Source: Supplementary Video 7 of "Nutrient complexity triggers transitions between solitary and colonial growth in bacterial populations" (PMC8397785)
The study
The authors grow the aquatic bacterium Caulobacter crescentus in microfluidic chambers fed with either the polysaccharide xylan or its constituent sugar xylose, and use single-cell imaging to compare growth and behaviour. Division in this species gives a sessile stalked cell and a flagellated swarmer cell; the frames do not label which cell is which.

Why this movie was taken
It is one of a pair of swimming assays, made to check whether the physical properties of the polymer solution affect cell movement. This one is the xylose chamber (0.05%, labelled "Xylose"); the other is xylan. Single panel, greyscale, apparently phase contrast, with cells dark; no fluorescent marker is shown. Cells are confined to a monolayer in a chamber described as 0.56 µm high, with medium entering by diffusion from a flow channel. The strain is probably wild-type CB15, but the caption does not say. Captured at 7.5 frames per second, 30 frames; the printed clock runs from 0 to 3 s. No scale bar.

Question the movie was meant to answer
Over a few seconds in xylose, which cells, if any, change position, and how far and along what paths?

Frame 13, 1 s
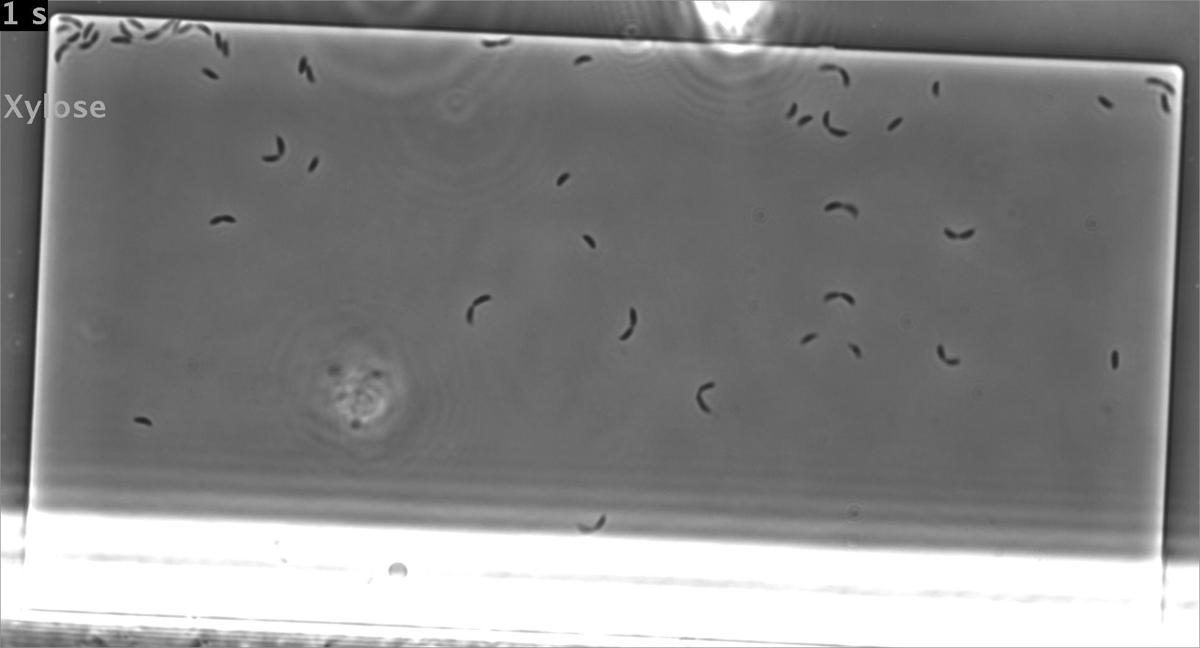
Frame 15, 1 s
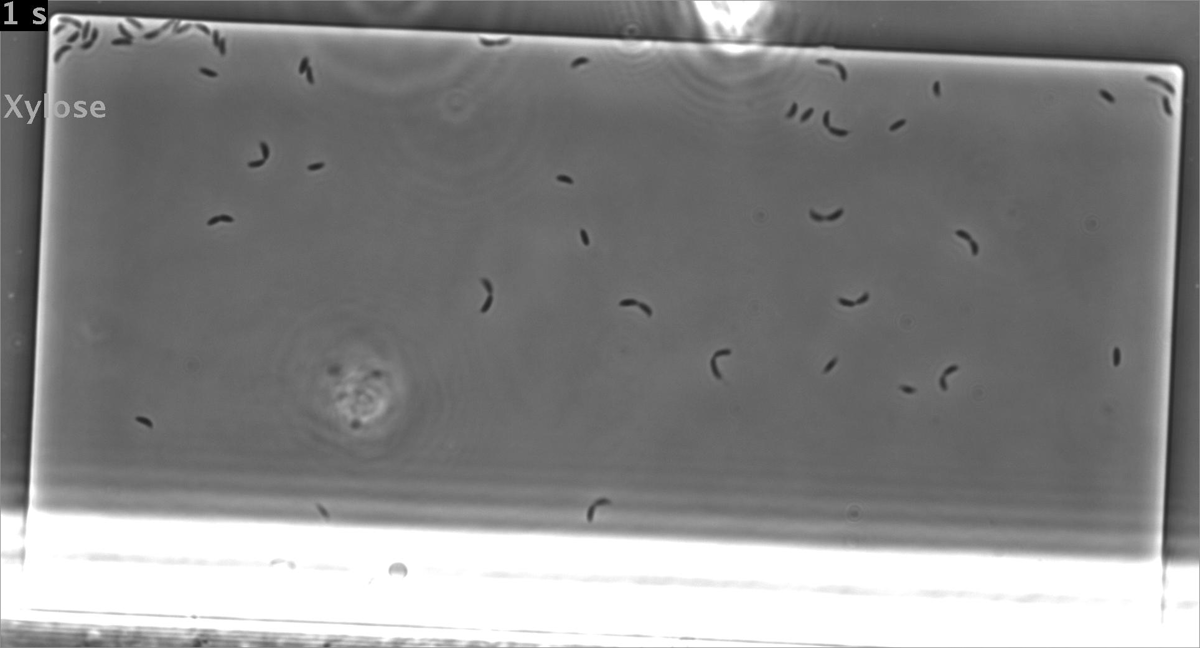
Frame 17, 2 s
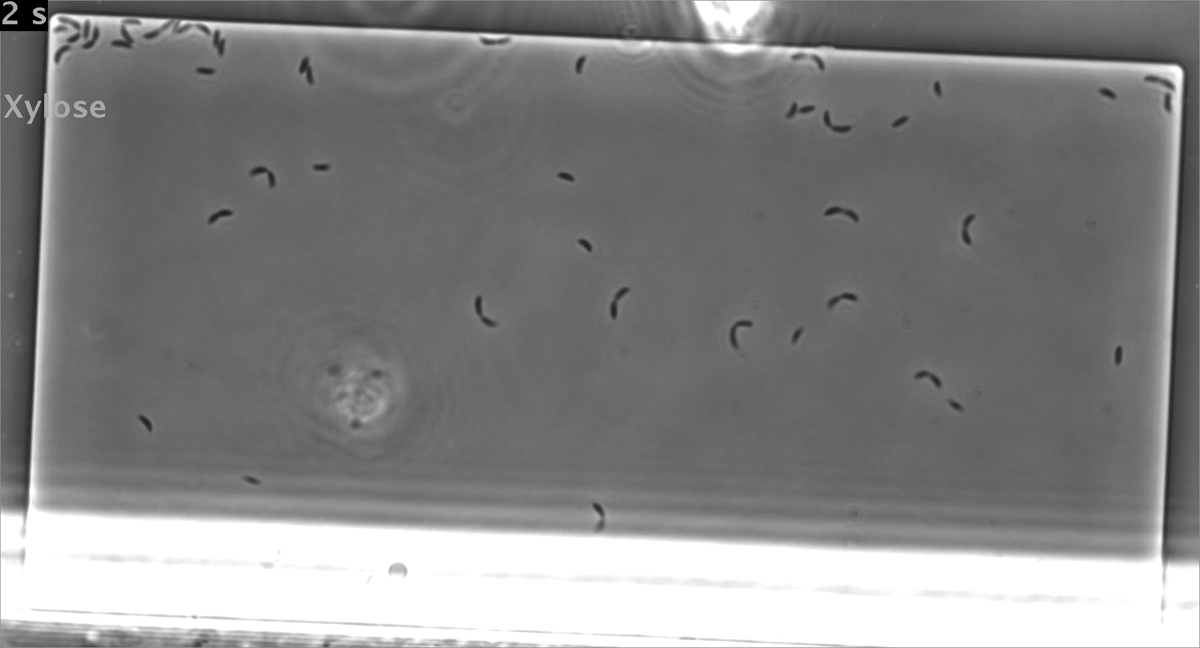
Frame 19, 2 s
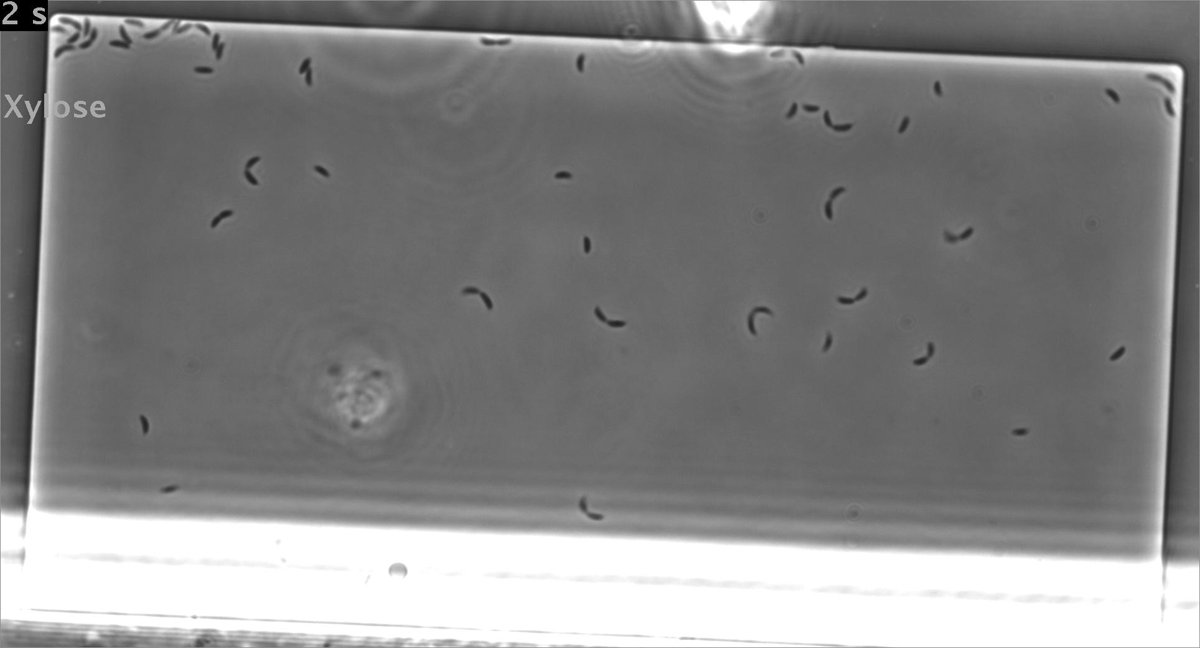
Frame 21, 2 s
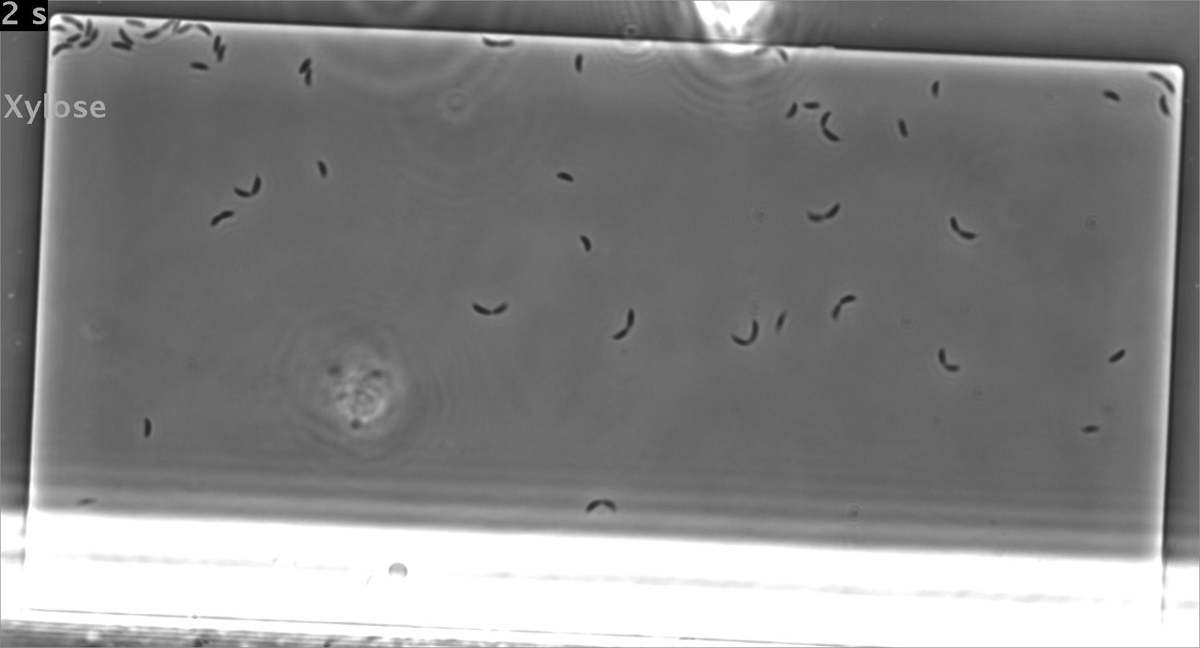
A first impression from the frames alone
After reversing, the swimmer nearly retraces its own curved path back to the same spinning cell. Seen: the outbound track curves toward parallel with the channel (frames 13-22); the return (frames 23-30) lies about 1-2 µm from it over roughly 20 µm or more and leads to the same pinched cell. The left-curving outbound path becomes a right-curving return. Established: at low Reynolds number, a rigid swimmer whose motor reverses exactly should retrace its path, apart from Brownian turning. Inference: flagellum, hook and wall geometry may have changed little across the switch, so reversal undoes exploration instead of randomising direction. The notes report the reversal but not the retracing. In other polar-flagellated swimmers, hook buckling after a reversal can produce a sharp reorientation; none is visible here.

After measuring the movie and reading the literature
Swimming bacterium reverses and retraces its curved path
One swimming Caulobacter cell in a very thin chamber backed up along its own gently curved track for about 26 µm, staying within about a micrometre of it, which fits a single tail motor running in reverse.

One cell, one event: of two reversals that could be scored in the two swimming movies, this one retraced and the other did not. The xylan cell turned about 136 degrees beside a sessile cell near a wall and ended 14.1 µm from its outbound path. A third candidate, with one outbound step, could not be scored.

The event itself is real. A small motile cell comes from near the back wall, passes a circling neighbour, touches a spinning pre-divisional pair at frame 16, heads for the side wall, and reverses between frames 21 and 22 about 6 µm short of it. It passes the pair again at frame 28 and is about a micrometre from its frame-13 position when the movie ends.

At 47 px to 5 µm it swims at about 28 µm/s both ways, slowing in the last two steps. Return positions lie 0.32 µm RMS from the outbound polyline over about 26 µm, 0.56 µm at most, or 0.75 µm with a spline. The path bends left at 45 deg/s going out and right at 49 deg/s coming back. The small wiggles do not match, so the arc is retraced, not each wobble.

The likely explanation is ordinary. Earlier work reports that a swarmer switching from pushing to pulling turns by about 180 degrees, while flicks come at the opposite switch. If the forward path is a chiral arc, a reversed motor should flip its curvature. From this turning point a straight return would end 9.9 µm off, and an unflipped arc 16 µm off. No flagellum is visible, so motor direction and mechanism are inferred. A visible groove was tested for and not found.

Two results cut against a simple reading. The return is closer than simulated rotational noise usually allows: 4-7% of runs at low diffusion, under 2% at higher values. This may be luck plus selection. And the xylan event gives no support for retracing as a rule. The wider idea that reversal undoes exploration is therefore unsupported.

The source passages read report speeds only. Supplementary Fig. 9 plots trajectories, but two attempts to display it failed. The nearest paper, PMC7568532, already reports near-retracing in Caulobacter rosettes and near-180-degree reversals in single swarmers. What is left is a measured overlay for one confined cell. Many reversals at higher frame rate, in chambers of several heights, would settle whether confinement matters.

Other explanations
1. Chance overlap of a reversal with an independently curved return: about 15%. For: 1 of 2 scoreable reversals retraced, and this one was selected as striking. Against: only 1 of 68 overlapping aligned run segments stayed as close, median 1.67 µm. The segments overlap, some are shorter than the return, and the closest is this swimmer's own earlier track, so this is not a formal p-value.
2. Guiding by a groove, streak or wall: about 3%. Background grey along the shared path is no different from parallel lines up to 24 px away (z = 0.3), while the same filter shows the visible fringes at -19 to +13 grey levels. A feature invisible in phase contrast is not excluded.
3. Passive flow or stage movement: <1%. Fixed specks stay put and neighbours do not move along.
4. Identity swap: <2% in frames 17-30, apart from the close pass at frame 28, where steps stay continuous. Near frames 12-13 it passes the circling cell, with continuous steps.
5. Flick: no heading break is seen at 7.5 fps; one shorter than a frame that cancels itself cannot be seen.

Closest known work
PMC7568532 (opened, passages), nearest: solitary C. crescentus swarmers reverse by about 180 degrees at CW-to-CCW and flick at about 90 degrees at CCW-to-CW; rosettes 'almost retraced' their previous path; circulation sense flips with motor sense. Same: reversal, retracing, sign-flipped curvature. Left as new: a measured overlay for one single cell in a 0.56 µm chamber.
PMC8175578 (opened, passages): 3D tracking of C. crescentus, reversals at push-to-pull, flicks at pull-to-push; no retracing distance in the passages read.
PMC4302598 (opened, passages): CB15 swims forward and backward at nearly equal speed with 'forward-backward-flick'; no path overlay in the passages read.
PMC4438609 (not opened, search abstract only): simulated E. coli circling near surfaces; background for chiral arcs, no reversal.

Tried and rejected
A second swimmer near the lower left (frames 15-22, then 28-30) looked like another return, but it enters the bright band at the chamber opening and cannot be followed as one cell. Several automatic turns in Video 6 were linking errors, one-step outbound legs or wall cells. Naming the motor direction from handedness was dropped: most scored Video 6 runs curve slightly right and a few left. A groove along the path was looked for and not seen.

